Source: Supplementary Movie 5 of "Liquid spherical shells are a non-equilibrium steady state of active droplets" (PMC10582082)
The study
The authors make synthetic, cell-free droplets in which a fuel (DIC, a carbodiimide) converts a peptide into a short-lived, positively charged form that binds the polyanion polystyrene sulfonate and phase separates (complex coacervation). They study how a continuous fuel supply affects the shape of this material.

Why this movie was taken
It follows one structure inside a water-in-oil microreactor holding 10 mM peptide precursor and 5 mM polystyrene sulfonate in 200 mM MES buffer, pH 5.3, with 0.5 M DIC in the surrounding oil as a continuous source of fuel. Sulforhodamine B (0.1 µM, shown orange) marks the coacervate material; dark areas have little dye. The paper calls the large ring-like object a spherical shell. Single-panel confocal time-lapse; apparently one optical plane, though this is not stated for this movie. Imaging began 3 h after fuel was added, and the printed clock counts from the start of imaging, 0 to 41 min (83 frames, about 0.5 min apart). Scale bar 20 µm.

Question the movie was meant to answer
Under continuous fueling, do the shape, size and thickness of the dye-marked material change over time, and if so how?

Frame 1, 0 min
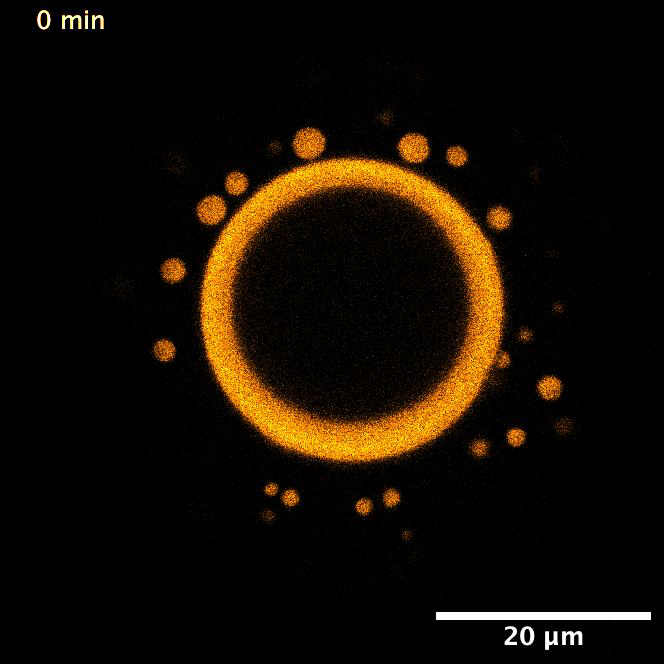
The system is a chemically fuelled coacervate, a liquid phase that lasts only while its peptide is kept activated. DIC seeps from the surrounding oil into the aqueous microreactor and converts precursor peptide into a positively charged form, which binds polystyrene sulfonate and condenses with it. In related carbodiimide-driven systems the activated peptide is an anhydride that water hydrolyses back to precursor, so the material is constantly built and lost. The movie asks whether, under this steady supply, the structure holds its shape, size and thickness.

Three hours into fuelling, the coacervate has already formed a closed, nearly circular shell about 28 µm across. Its wall is roughly 3 µm thick, slightly thicker on one side, and surrounds a core as poor in sulforhodamine B as the outside, so the core is probably dilute, watery solution. The wall's outer boundary is sharp, but the inner one fades more gradually.

Small droplets, about 1 to 3 µm wide, surround the shell and appear filled, so hollowness may depend on size. One guess is that activated peptide entering a large body hydrolyses before reaching its centre, leaving the core unsupported. A single frame cannot show whether the shell is steady, growing or thinning.

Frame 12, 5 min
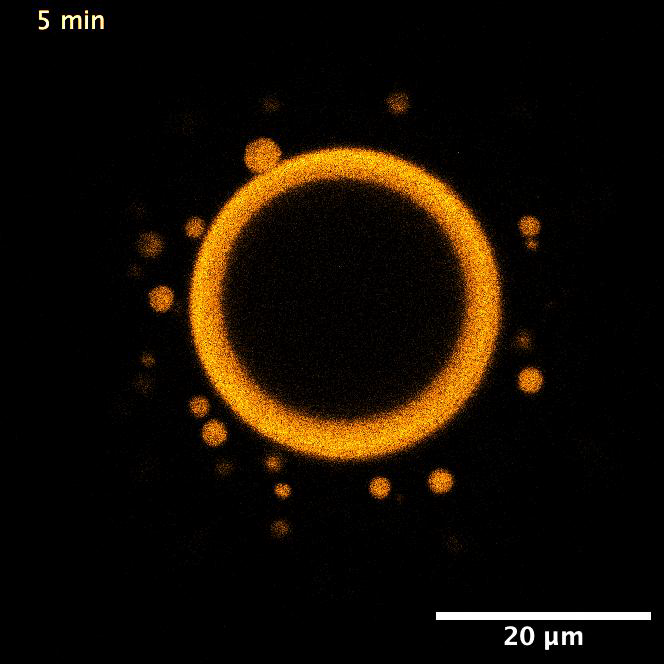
The shell is growing by taking in neighbouring droplets, and its wall behaves as a liquid. Around 3 min one droplet has become a low bump on the wall while another is joined to it nearby; about half a minute later that side is smoothly curved again. Another droplet, touching the opposite side, has likewise become a bulge by then. Surface tension probably drives this rounding.

Over 5 min the shell widens from about 28 to 29 µm, while the wall stays near 3 µm thick. The dye-poor core has therefore expanded too, by roughly 0.7 µm. Added coacervate seems to spread around the shell rather than fill the core, as expected if turnover of activated peptide limits wall thickness, though this is still inference. Fusion probably supplies part of the growth, and direct uptake of fresh peptide could add more; a slight focus shift could also contribute to so small an increase.

Droplets still surround the shell in new positions, so they move, and fresh ones may be forming or drifting into the plane.

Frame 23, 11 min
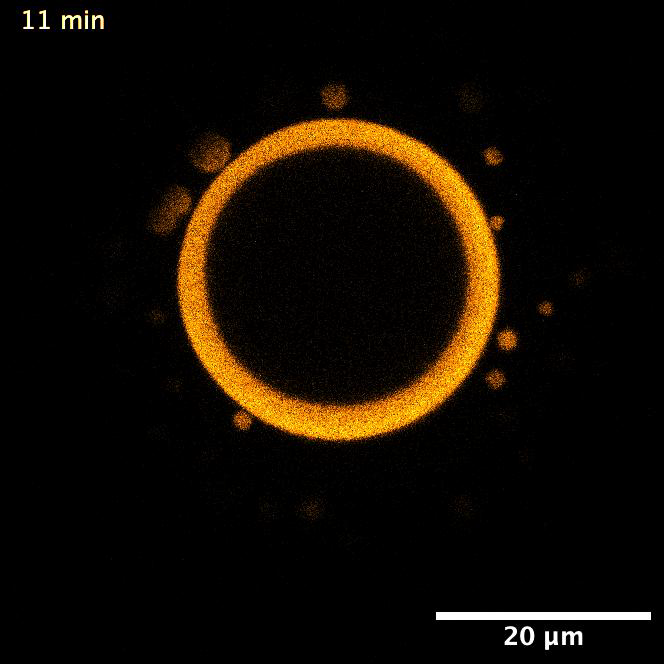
The shell keeps widening and keeps taking in droplets, while its wall looks thinner in this plane. From 5 to 11 min it goes from about 29 to 30 µm across, the core from about 22.8 to 24.4 µm, and the mean wall from roughly 3.1 to 2.8 µm. The wall's outer edge also becomes crisper over these minutes, so the optical plane may be moving closer to the widest part of the sphere, which would by itself widen the ring and thin its wall. Real thinning is therefore possible but not established, and neither is any balance between coacervate gain and loss.

Droplets still feed the liquid wall. At 6 min two bulges about 1 µm high mark mergers on one flank, and by 7 min the outline is round again; a single bulge near 8 min and another near 9 min each relax within about half a minute. Peptide deactivation probably removes material meanwhile, perhaps mainly at the inner face, where activated peptide would be scarcest. To the extent that the core really grows, water must enter it, presumably across the wall.

Fewer sharp droplets remain nearby. Fusion may be depleting them, but the dim ones may simply lie outside the focal plane.

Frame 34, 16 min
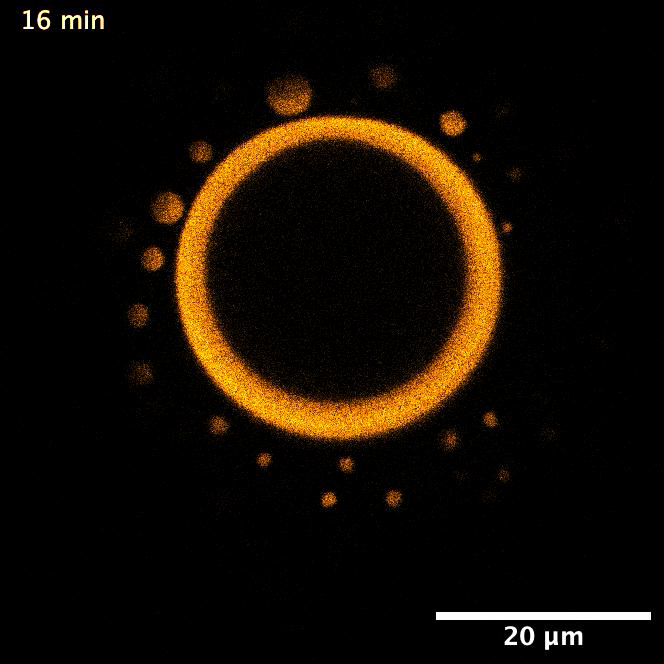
The shell continues to grow slowly and its wall is still liquid. It widens from about 29.9 to 30.3 µm between 11 and 16 min, with a core near 24.4 µm and a mean wall of about 3 µm at the end. Around 12 min the rim softens within half a minute, the wall appears to thicken from 2.7 to 3.3 µm and the outer width drops by about 0.6 µm; a change this fast and this reversible is best explained by a shift of the optical plane, so the thinning seen by 11 min was probably at least partly the same effect.

Droplets appear to merge with the wall around 14 min, and a low bump on another flank at 15 min has smoothed by 16 min. Their input probably slightly exceeds what deactivation removes.

The number of sharp droplets around the shell triples in the same half-minute in which the rim softens, so it mostly reflects which plane is seen and says little about depletion or new condensation. In a closely related fuelled coacervate inside oil-bounded compartments, new droplets keep nucleating at the top, sediment and fuse at the bottom (PMC11865504), so a steady supply is plausible here. Even a droplet about 4 µm wide looks filled, consistent with hollowness needing a larger size. The wall is still uneven, thickest on the same side as before.

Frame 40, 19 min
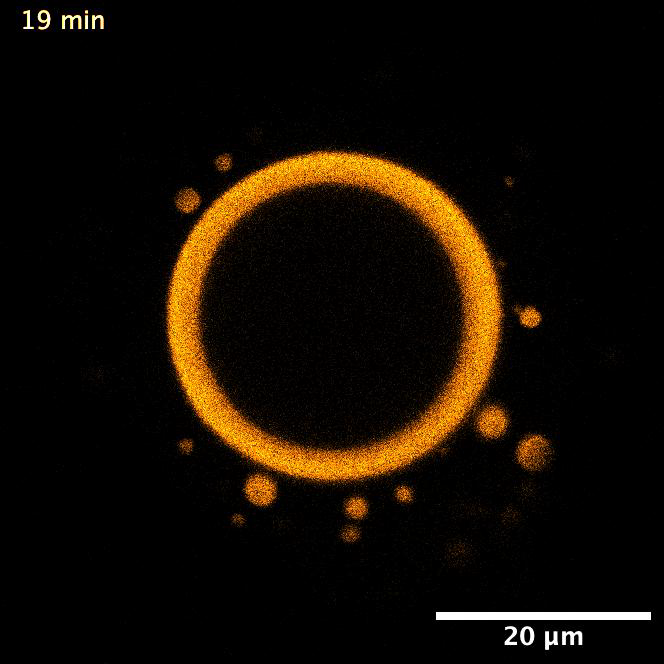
The shell is still growing slowly by taking in droplets. It widens from about 30.3 to 30.8 µm and its core from about 24.4 to 24.9 µm, while the mean wall stays near 3 µm, so shell and core expand together at roughly constant thickness. Input probably slightly exceeds loss by deactivation.

At 17 min a droplet forms a broad bulge on the wall; half a minute later that flank is smooth and low bumps mark other sites. Free droplets also fuse with each other: a neighbouring pair becomes a doublet at 18 min and apparently one round droplet by 19 min, so the shell receives larger parcels.

In the last half-minute the thickest part of the wall moves to another flank, in the same step in which the whole shell jumps sideways by about 3 µm. Redistribution that sudden fits a rotated shell or a changed optical section better than slow liquid flow within the wall.

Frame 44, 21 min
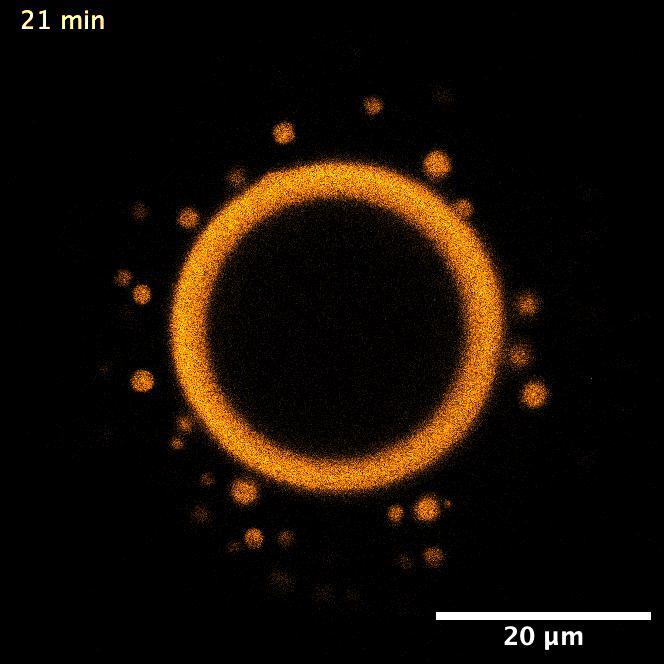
The shell holds its size and stays liquid, while the view of its surroundings changes. It is about 30.8 µm across at both 19 and 21 min, so no growth is measurable over these two minutes. The wall reads about 3.2 µm against 2.9 µm at 19 min and the core slightly under 24.5 µm, but the wall's edges are also softer, so focus could account for this apparent thickening.

The wall still takes in material: a bulge on one flank at 20 min has smoothed half a minute later, and a new low bump marks that side at 21 min. Such small parcels add too little to register in the diameter, and deactivation probably offsets some of them.

Sharp droplets around the shell roughly double, but they do so in one half-minute step between 19 and 20 min, exactly when the rim softens. A shift of the optical plane therefore explains most of this increase, and it is not good evidence for fresh condensation. The largest neighbours are no longer in view at 21 min; they may have fused, drifted or left the plane.

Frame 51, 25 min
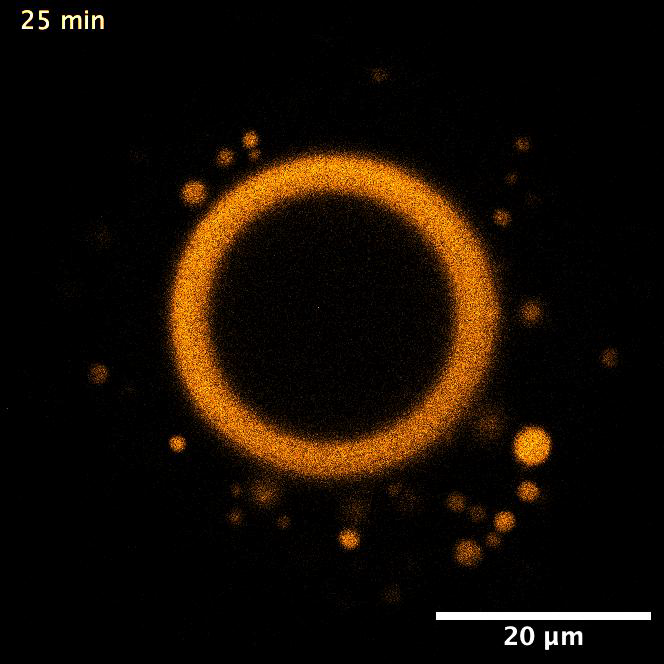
The shell is probably still expanding slowly, with a nearly constant wall. In the sharp views around 24 min it is about 31.5 µm across, with a core near 25.5 µm and a wall just under 3 µm. Uptake of coacervate and fresh peptide probably still slightly outpaces deactivation, while water enters the core.

Droplets still merge with the liquid wall. At 23 min a bulge nearly 1 µm high deforms one flank, with other droplets touching the wall beside it, and half a minute later the outline is round again.

At 25 min the shell suddenly looks about 30 µm wide with a wall of roughly 3.5 µm, and its whole rim is blurred and dim. Sectioning the sphere away from its equator would narrow it and thicken the wall in this way. The surrounding droplets do not match those at 24 min, yet several sit where droplets sat at 19 min, although neighbours usually rearrange within half a minute. This view was therefore probably recorded just after the one at 19 min and is shown out of order, so it says nothing about a contraction at 25 min.

One droplet near 3.5 µm is bright and apparently filled, again consistent with hollowing needing a larger size.

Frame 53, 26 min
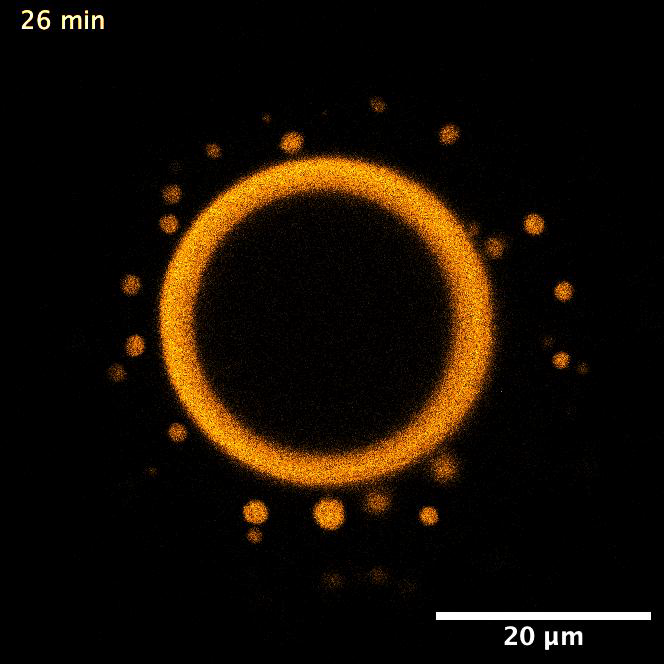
Nothing new can be said about the shell here, because from just after 25 min the movie shows again, down to the image noise, the views already seen from 20 min. The shell at 26 min is therefore the shell of 20 min: about 31 µm across, with a core near 24.5 µm and a wall of about 3.1 µm. Its apparent recovery from the blurred view is not a response of the coacervate, and the low bump that smooths within half a minute is the same merger seen at 20 min, not a further one.

What is known about growth thus rests on the sharp views up to 24 min. If the shell is a sphere, it then held about 1,500 µm³ more coacervate than at the start. A droplet 3.5 µm wide would add only about 0.3% to the shell's volume, so this growth would need roughly 65 of them. Far fewer mergers are visible in this plane, so direct uptake of activated peptide, or many fusions outside the plane, probably contributes too.

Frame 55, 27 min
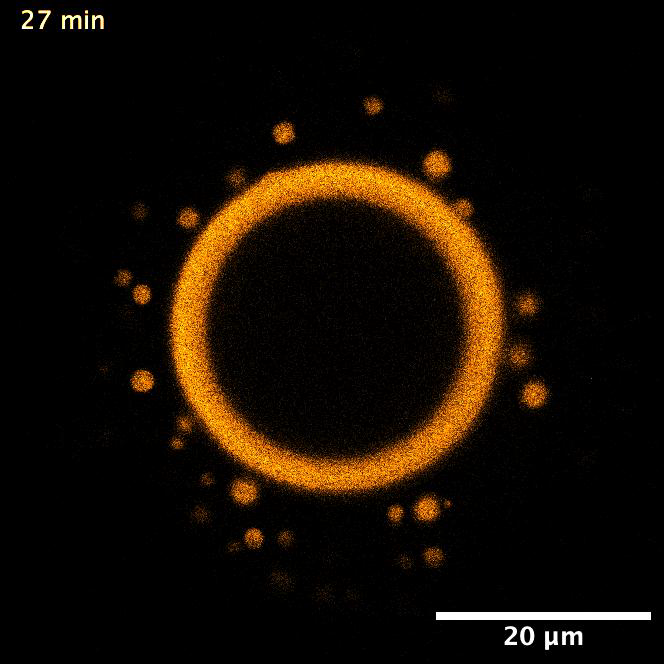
The shell gives no new information in this interval, since the movie is still repeating earlier views exactly: 27 min is the image already shown at 21 min. The shell again appears about 31 µm across, with a core near 24.4 µm and a wall of about 3.2 µm, and this agreement reflects the repeat and not stability of the coacervate over six minutes.

The low, angular bump on one flank is likewise the one seen at 21 min. It is probably a droplet caught merging, before surface tension has rounded the wall, and it should be counted once. On another flank a small droplet overlaps the rim, but it could lie just above or below the plane instead of fusing. The droplets around the shell, all apparently filled, also stand exactly where they stood before, whereas in newly recorded views they rearrange from one frame to the next.

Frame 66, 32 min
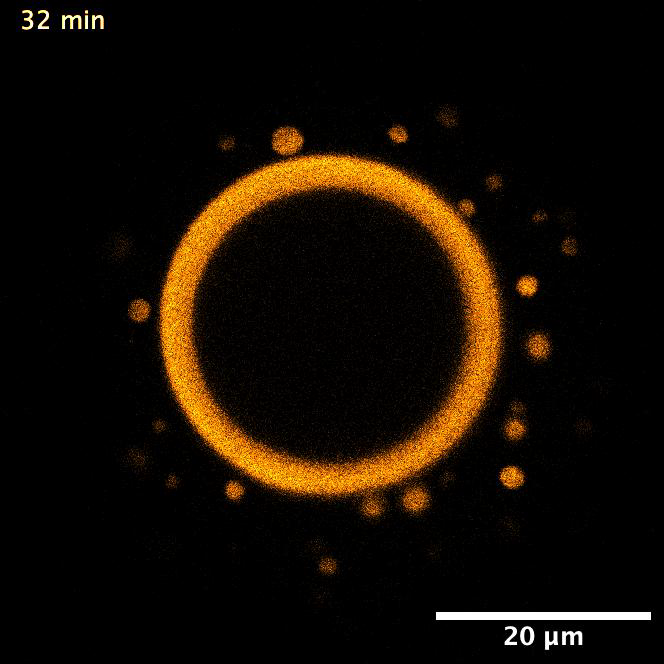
The shell is still slightly larger by 32 min, with its wall near 3 µm thick, but only the last two minutes of this interval are new. Up to 30 min the movie continues to repeat the views of 22 to 24 min, so the broad bulge near 29 min is the merger already seen at 23 min and adds no further uptake.

The first new view, at about 30 min, has a soft rim and looks about 31.0 µm across. As the rim sharpens, the shell reaches about 31.7 µm at 32 min, with a core near 25.7 µm and a wall of about 3.0 µm. Most of that rise is probably focus, but the width is already a little above the sharp view at 24 min although this one is less sharp, so coacervate gain probably still outpaces peptide deactivation, with water filling the larger core.

In the new views dim droplets overlap the rim, but none clearly deforms it, so no merger can be confirmed here. Droplets up to about 3 µm remain filled. The wall's persistent thinness beside a widening core fits turnover limiting thickness, but does not prove it.

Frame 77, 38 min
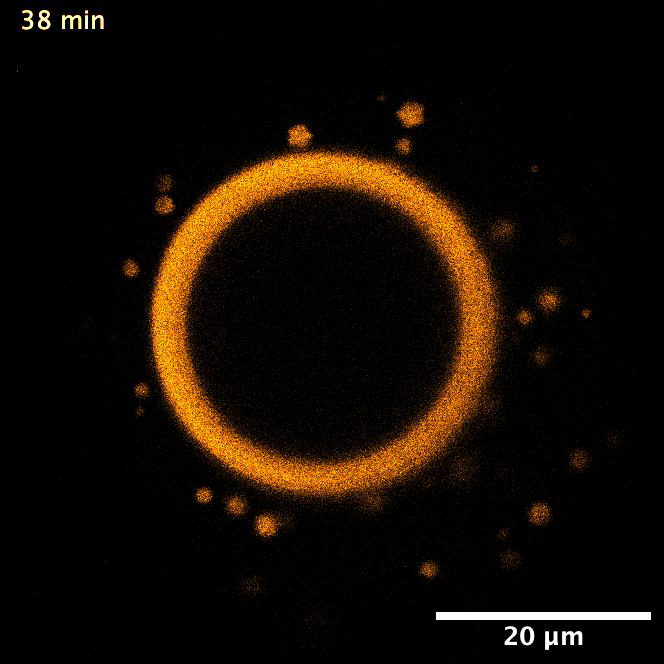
The shell is still expanding slowly as a thin-walled liquid body, and its core widens with it. In the sharpest view, around 37 min, it is about 32.4 µm across, against 31.7 µm at 32 min, with a core near 26.6 µm and a wall just under 3 µm. By 38 min it measures about 32 µm with a wall of 3.1 to 3.3 µm, but one flank has blurred, so this is probably a tilt or focus effect and not thickening.

The wall still absorbs droplets: a bump about 1 µm high on one flank at 37 min is gone half a minute later, leaving a smooth outline. Filled droplets, mostly 1 to 3 µm wide, still surround the shell, so fuelling probably still sustains condensation.

Since the start the shell has widened by roughly 4 µm with little change in thickness. For a sphere, that means a net gain of perhaps a quarter to a third in coacervate volume. Gain spread over a larger surface fits turnover limiting wall depth, though this remains inference.

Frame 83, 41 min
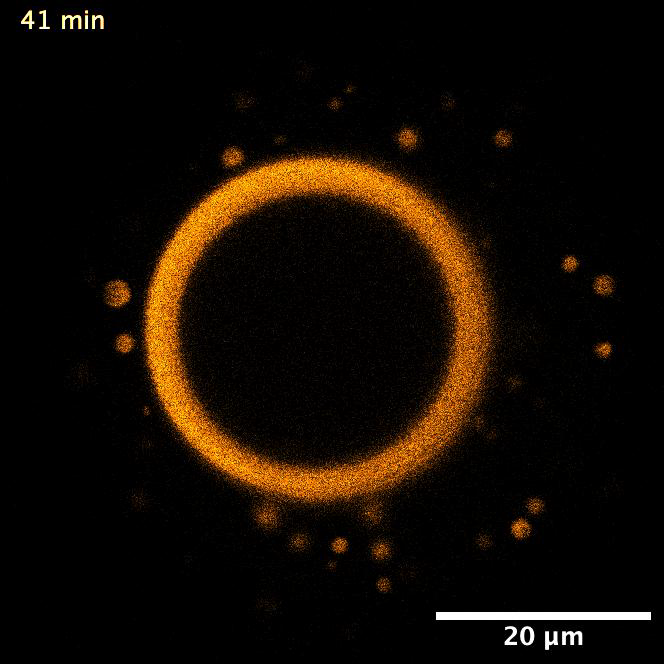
The shell ends the recording still intact, round and liquid, and about as large as at 37 min. In the sharpest late view, around 40 min, it is about 32.4 µm across with a wall just under 3 µm and a core near 26.7 µm. At 41 min it looks nearer 32 µm with a wall of about 3.1 to 3.4 µm, but one flank is soft-edged, so focus probably accounts for the difference.

Around 40 min a droplet touches the wall at a small, pointed bump, as if a liquid neck is opening. Half a minute later the outline is smooth, although a dim droplet nearby means it may not have merged fully. Droplets up to about 3 µm remain filled.

Over the recording the shell has widened by about 4 µm at nearly constant thickness, and the core has expanded with it. Because about 5 min of the movie are a repeat, this growth probably took nearer 36 min than the 41 min on the clock. Fuelling therefore sustains net coacervate gain, probably through fusion and fresh peptide. Turnover limiting wall depth would explain the steady thickness, but deactivation itself is never visible here.

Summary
DIC seeping from the oil activates peptide, which condenses with polystyrene sulfonate into a liquid coacervate. Three hours in, this material already forms a closed shell around a dye-poor, probably watery core. Over the recording the shell stays round while its outer diameter grows from about 28.3 to 32.4 µm and its core from about 22 to 26.6 µm in the sharp views. The wall remains near 3 µm thick. For a sphere, this means roughly 25–35% more coacervate.

Filled droplets fuse with the wall repeatedly, for example around 3, 6, 8, 17, 23 and 37 min, and the resulting bumps smooth within about half a minute to a minute, as expected of a liquid. Fresh peptide may also be added directly. Water must enter the widening core. Peptide deactivation probably limits wall depth, but neither deactivation nor peptide exchange is visible. In related peptides the activated form is an anhydride that hydrolyses with a half-life of about a minute (PMC9828839, PMC11865504).

One stretch must not be read as new behaviour. From just after 25 to 30 min the movie repeats exactly the views shown from 20 to 24 min, and the blurred view at 25 min probably belongs right after 19 min, because its droplets match that view. The clock therefore probably overstates the elapsed time by about 5 min.

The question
The movie answers this partly: clearly for shape and the direction of size change, less precisely for thickness. The shell keeps its round, hollow form apart from brief fusion bumps. It widens by about 4 µm, seen by comparing 0, 16, 24, 37 and 40 min. Growth is slow, roughly 0.1 µm per minute, and apparent pauses, thinning and thickening follow changes in focus: each time the rim softens, the ring looks narrower and its wall thicker. Mean thickness shows no sustained trend beyond a few tenths of a micrometre. This movie cannot show how the shell first formed, whether growth would stop, or whether removing fuel would collapse it.

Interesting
First, the shell is hollow, but neighbours up to about 4 µm appear filled. This fits a size threshold set by how far activated peptide travels before hydrolysing. Companion recordings of the same composition support a threshold: one droplet about 4.4 µm wide stays filled throughout, while another stays filled from about 19 µm, then loses its centre at about 22 µm and within about 10 min becomes a shell with a wall near 3.5 µm. Related peptide coacervates also form vacuoles only when their droplets grow larger (PMC13485242). I am fairly confident of the size dependence, less so of the cause. Varying the fuel supply or hydrolysis rate and measuring threshold and wall thickness would test it.

Second, the wall is uneven. It is thickest on the same side from 0 to about 18 min, then thickest on another flank by 19 min, in one half-minute step in which the shell also jumps sideways by about 3 µm. Rotation of a shell with an off-centre core, or a changed optical section, explains this better than slow flow; my confidence is moderate. Three-dimensional stacks with tracer beads would separate them.

Third, many droplets lie beside the shell without visibly fusing, while others merge. Thin liquid films or surface charge may delay coalescence, though some droplets may only appear close in projection. My confidence is moderate to low. Fast volumetric imaging at different salt concentrations, tracking contact times, would test this.

